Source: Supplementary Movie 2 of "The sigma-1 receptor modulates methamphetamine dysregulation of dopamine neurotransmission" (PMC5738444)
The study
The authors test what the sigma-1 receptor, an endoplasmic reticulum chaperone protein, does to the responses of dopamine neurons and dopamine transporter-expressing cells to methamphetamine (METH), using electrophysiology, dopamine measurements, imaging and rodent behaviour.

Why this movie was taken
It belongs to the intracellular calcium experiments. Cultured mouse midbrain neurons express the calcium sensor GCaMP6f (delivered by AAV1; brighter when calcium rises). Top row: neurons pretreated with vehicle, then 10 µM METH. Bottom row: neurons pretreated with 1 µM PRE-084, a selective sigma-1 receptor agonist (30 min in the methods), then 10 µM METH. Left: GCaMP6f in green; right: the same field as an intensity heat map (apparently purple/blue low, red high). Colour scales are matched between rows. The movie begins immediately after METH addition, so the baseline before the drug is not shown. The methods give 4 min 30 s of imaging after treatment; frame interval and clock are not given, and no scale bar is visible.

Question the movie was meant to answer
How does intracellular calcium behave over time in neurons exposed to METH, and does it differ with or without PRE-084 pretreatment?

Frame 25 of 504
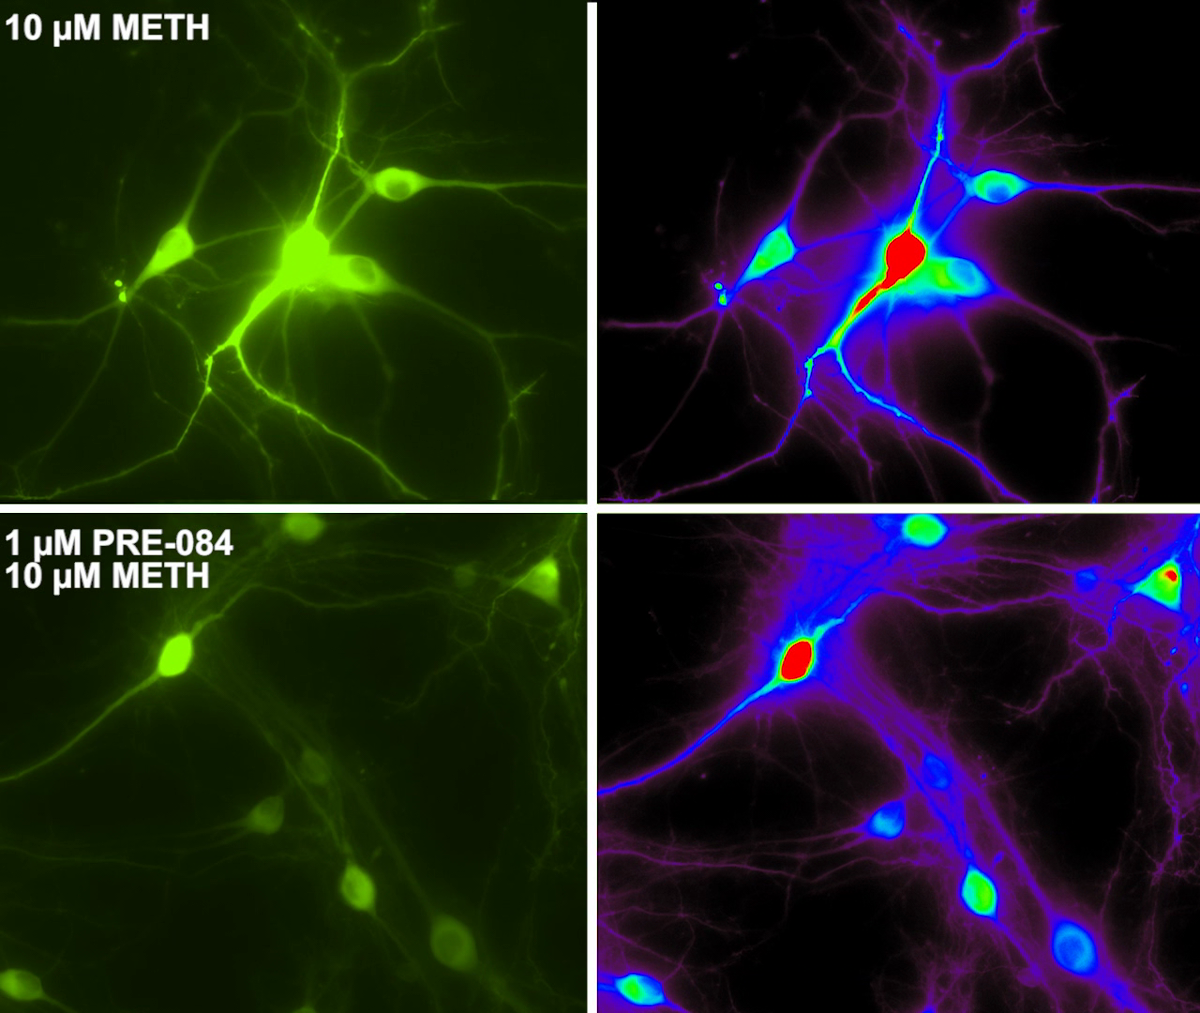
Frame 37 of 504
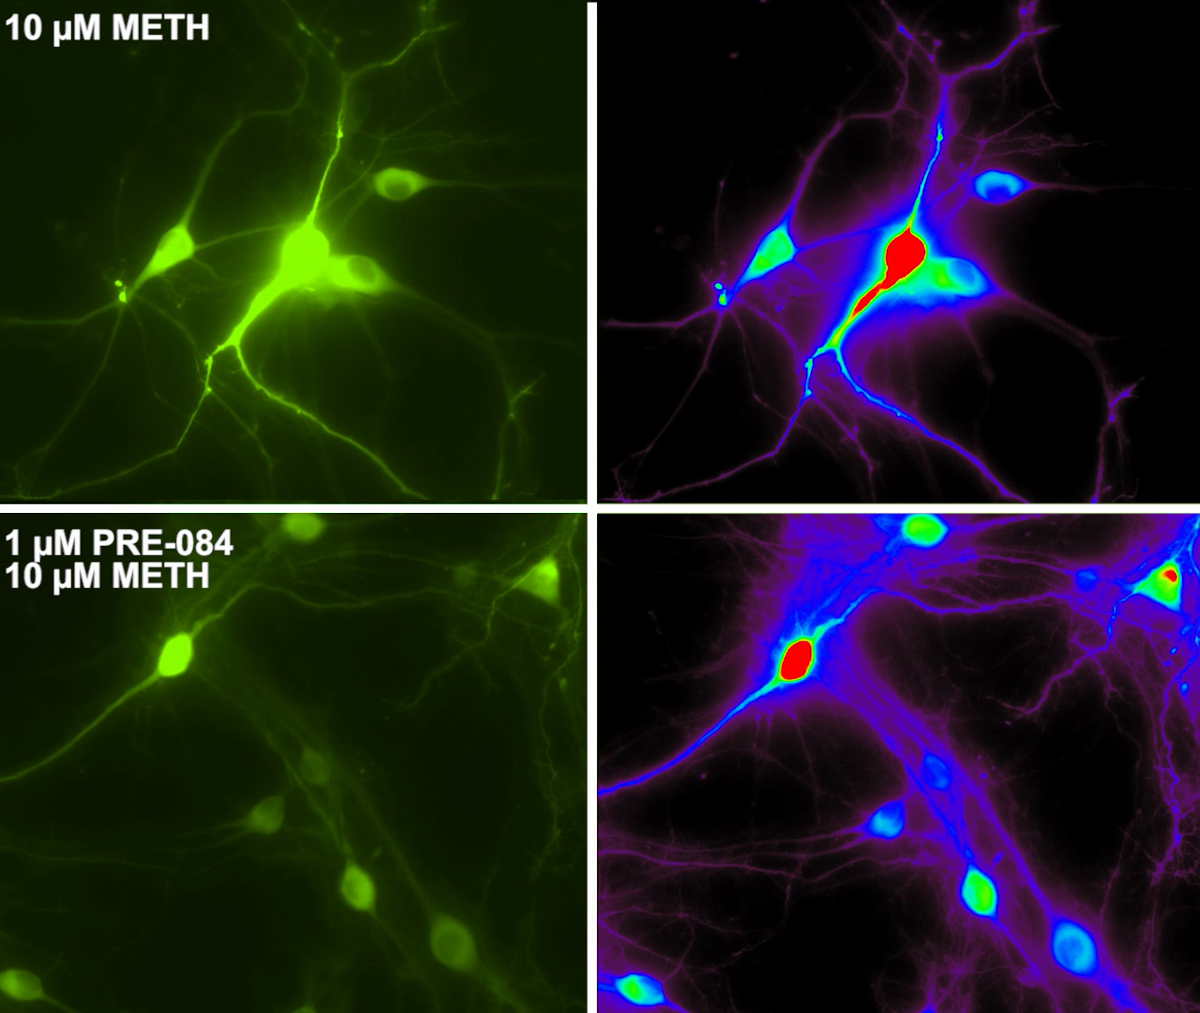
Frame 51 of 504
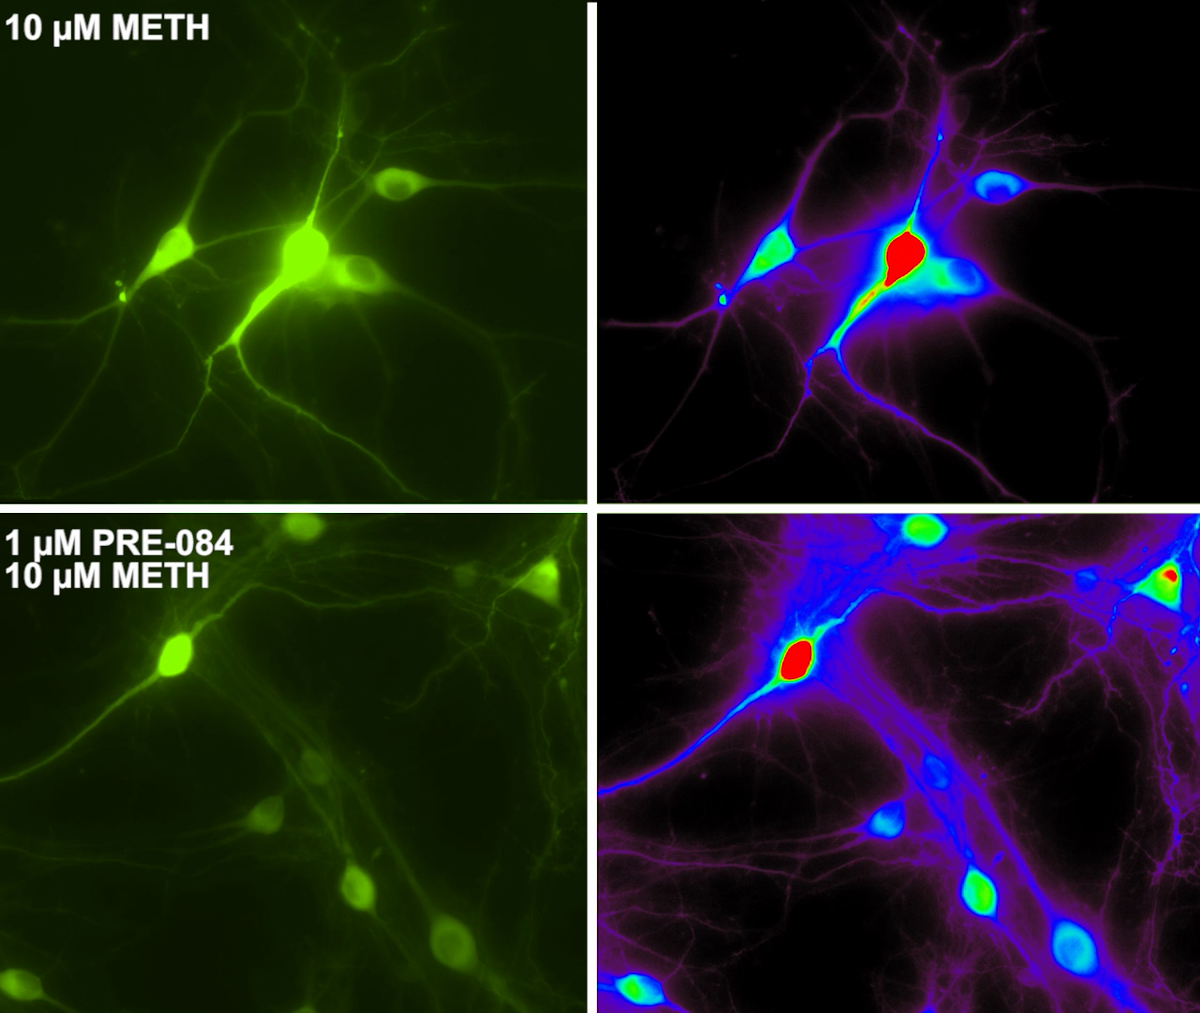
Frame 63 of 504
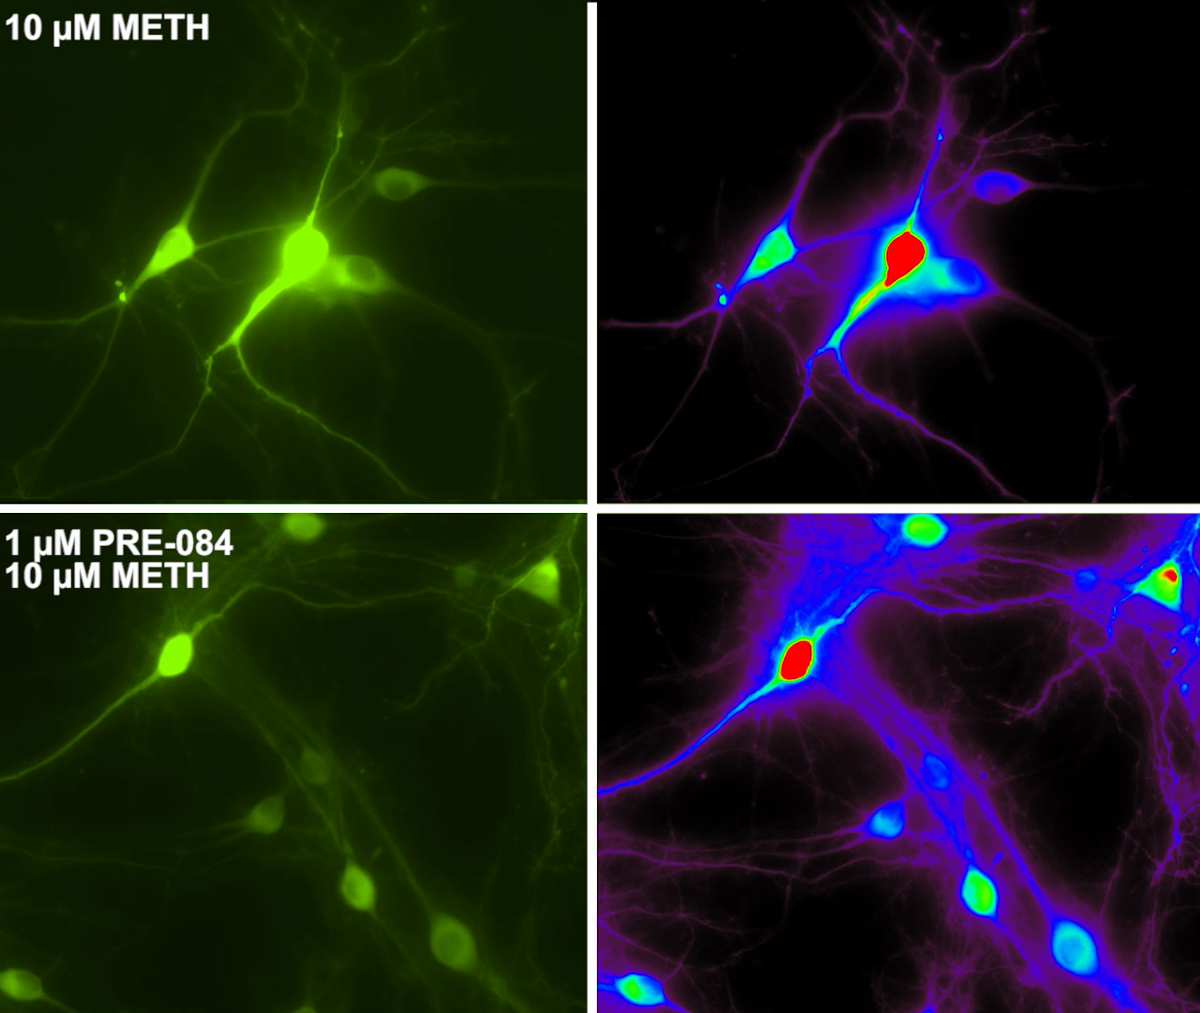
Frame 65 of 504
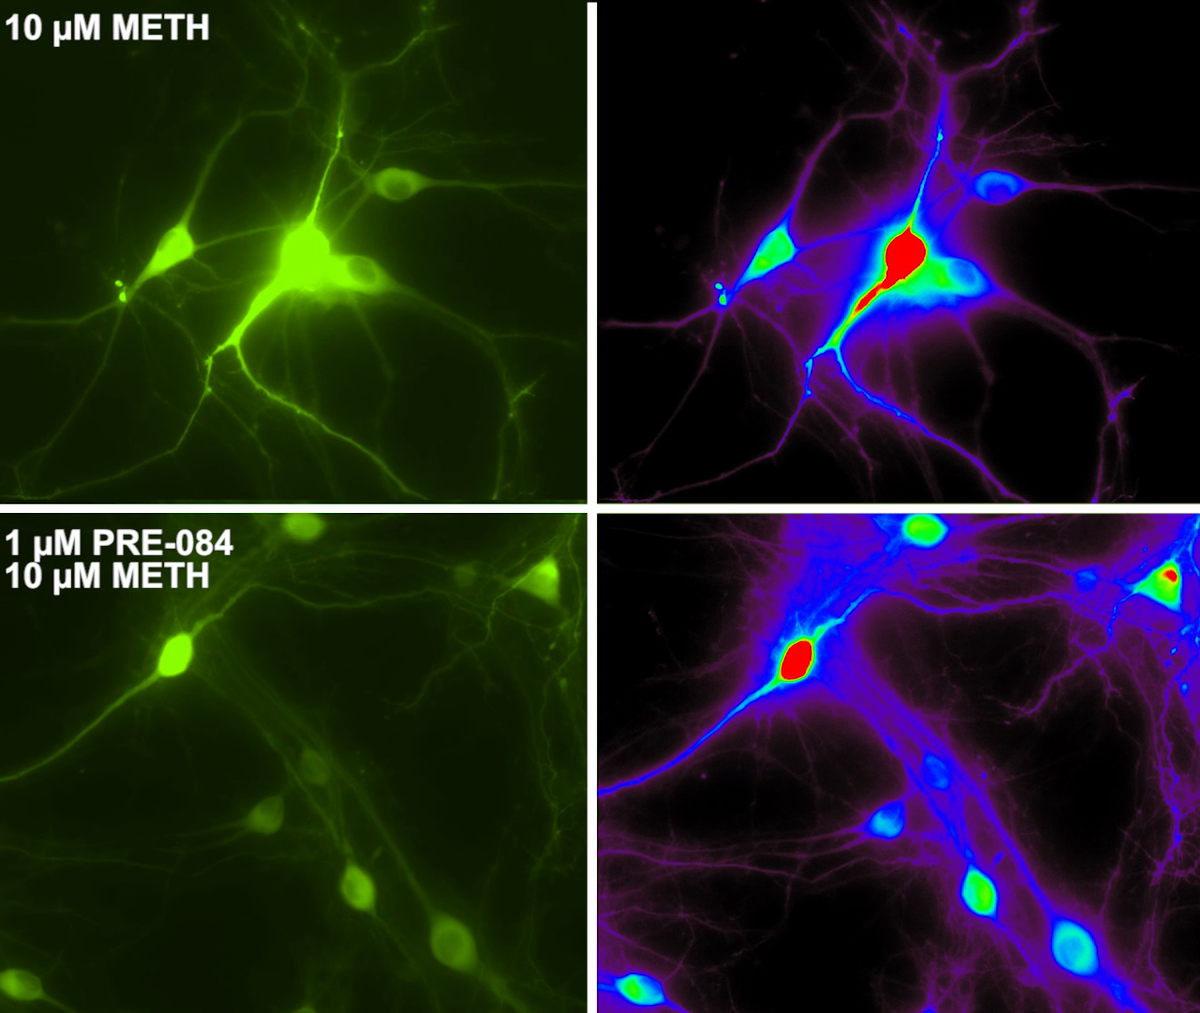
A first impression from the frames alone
Two neurons form a tightly paired unit, while the cell touching one of them keeps its own schedule. Seen: the small cell and the adjoining soma light up together again and again (25, 79, 273, 297, 425). The brightest neuron is active without them at 136 to 154 and 402 to 412, and clears calcium through several of their bursts. My earlier tally put about 30 of 35 small-cell onsets within one frame of an adjoining-cell onset. The soma that abuts the adjoining cell is therefore not its functional partner. Inference: the pair shares a presynaptic source or is directly coupled, chemically or by gap junctions. METH may be acting on a micro-network rather than on each cell separately.

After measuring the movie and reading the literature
Two neurons burst together; a touching neighbour mostly doesn't
In one dish of mouse midbrain neurons given methamphetamine, 29 of 34 sudden calcium rises in one small neuron fell within a frame of a rise in a nearby neuron, while a brighter cell apparently touching that neighbour matched either of them no more often than chance, as expected of an ordinary, selectively wired culture.

What cannot be tested comes first: the movie has no pre-drug frames, no synaptic or gap-junction blockers and no recordings, so why these cells fire together, and whether methamphetamine matters, are untested. What can be tested is timing, in one field, one pair and one comparison cell.

The small upper neuron (A) and the soma beside the brightest neuron (B) brighten abruptly together. Of 34 A onsets, 29 fell within one frame of a B onset. Shifted traces gave 7 on average; a stricter test that only jitters onsets by 3-10 frames gave 6.4 and never more than 14. Distant processes of the two cells agree, 26 of 36.

Glare does not explain it. The background beside B's process steps by 1.3 units at shared onsets, against 6.9 in the process after subtraction, and remote background does not move.

The brightest cell (C), saturated at the soma and so read from dendrites, matched A in 5 of 17 onsets and B in 5 of 17, not distinguishable from chance. Its left and lower dendrites rose at 14 and 10 of 30 shared onsets. It was silent while the pair was busy at 80-130 and 455-485, and active with A nearly silent at 136-154.

Several measurements pull the other way. C has few onsets, and C-A reaches p 0.07 by jitter; it correlates faintly with B-type neurites (0.11-0.24); its apical region steps with the pair, probably from overlapping neurites; and 25, 65 and 254 are triple coincidences. So C is 'mostly separate', not proven independent. Five A and six B onsets are unmatched, which also argues that these are two cells. The reader's 402-412 example is weak.

Shared synaptic drive is the likeliest cause (about 0.75). At roughly half a second per frame, common input, a direct synapse and gap junctions all look simultaneous. The cultures were grown in kynurenate, whose removal may promote bursting; that is inference.

The PRE-084 field has no pair this strong; its best usable one matches 3 of 9. It is a different, quieter field and cannot show a drug effect.

The source paper's Fig. 10 plots peak amplitude per soma, and I found nothing on timing between cells. The nearest opened paper, PMC6752877, measured pairwise correlations in such cultures and found their average not altered by 10 uM METH. What remains new is one example in which apparent contact did not predict pairing. The finding is real, ordinary, and mainly a caution that neurons in one field are not independent samples.

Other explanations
1. Gap junctions: about 0.15. For: zero lag at this frame rate; an A process runs toward the B/C cluster. Against: unequal sizes (A large with modest B at 425, the reverse at 73-78) and unmatched events; neither is decisive, and nothing shows a junction. 
2. Glare between cells: about 0.03. Against: background step by B's process 1.26 against 6.92 locally subtracted, distant ROIs agree, C does not step. 
3. Illumination, frame or compression artefact: about 0.02. Against: remote background steps 0.00-0.06. 
4. One cell, or A's neurite over B: about 0.03. Against: two somata with nuclei, A-mostly event at 312 and B-mostly events at 58 and 452. 
5. Chance from two busy cells: under 0.01 (jitter maximum 14 against 29). 
6. Each cell responding to METH alone: would fit C, but not the A-B match.
Other causes of shared timing, including glial or diffusible signals: about 0.02, untested.

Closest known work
Nearest opened: PMC6752877, 2019, GCaMP6f in primary ventral midbrain cultures, 10 uM METH, pairwise correlations before and during drug. Same: preparation type, sensor, dose, and unequal correlation among pairs. It reports mostly positive connectivity at baseline and in METH, average not altered, some strongly linked pairs dropping out, about 88% GABAergic. Differs: whole networks at 10x and 10 frames/s with baseline; no touching cell shown to be excluded. Left as new: only this one example, that apparent soma contact did not predict pairing. 
Not opened (abstracts only): PMC8153059 (synchronous bursting ubiquitous in cultured networks, glutamate-driven), PMC6739638 (synchronized and non-synchronized patterns in a dissociated human network), PMC5933921 (gap-junction coupling present in rat, absent in mouse, neuroendocrine dopamine neurons), PMC12996147 (model of synchronous midbrain bursts).

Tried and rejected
Missing module in the first script. C soma and fourth soma unusable (saturation, inversion). C apical ROI set aside for overlap, though it steps with A-B. Leader within the pair: none found (rise fraction, Wilcoxon p 0.82). C driving B: process p 0.12, nucleus p 0.015, a check. Neurite colour map used as a guide only, because A and B are collinear. A fixed statement that A follows only B's larger events was narrowed: the sizes overlap, one unmatched B event measures 12.5. Spot-type background ROI rejected as a flat control.

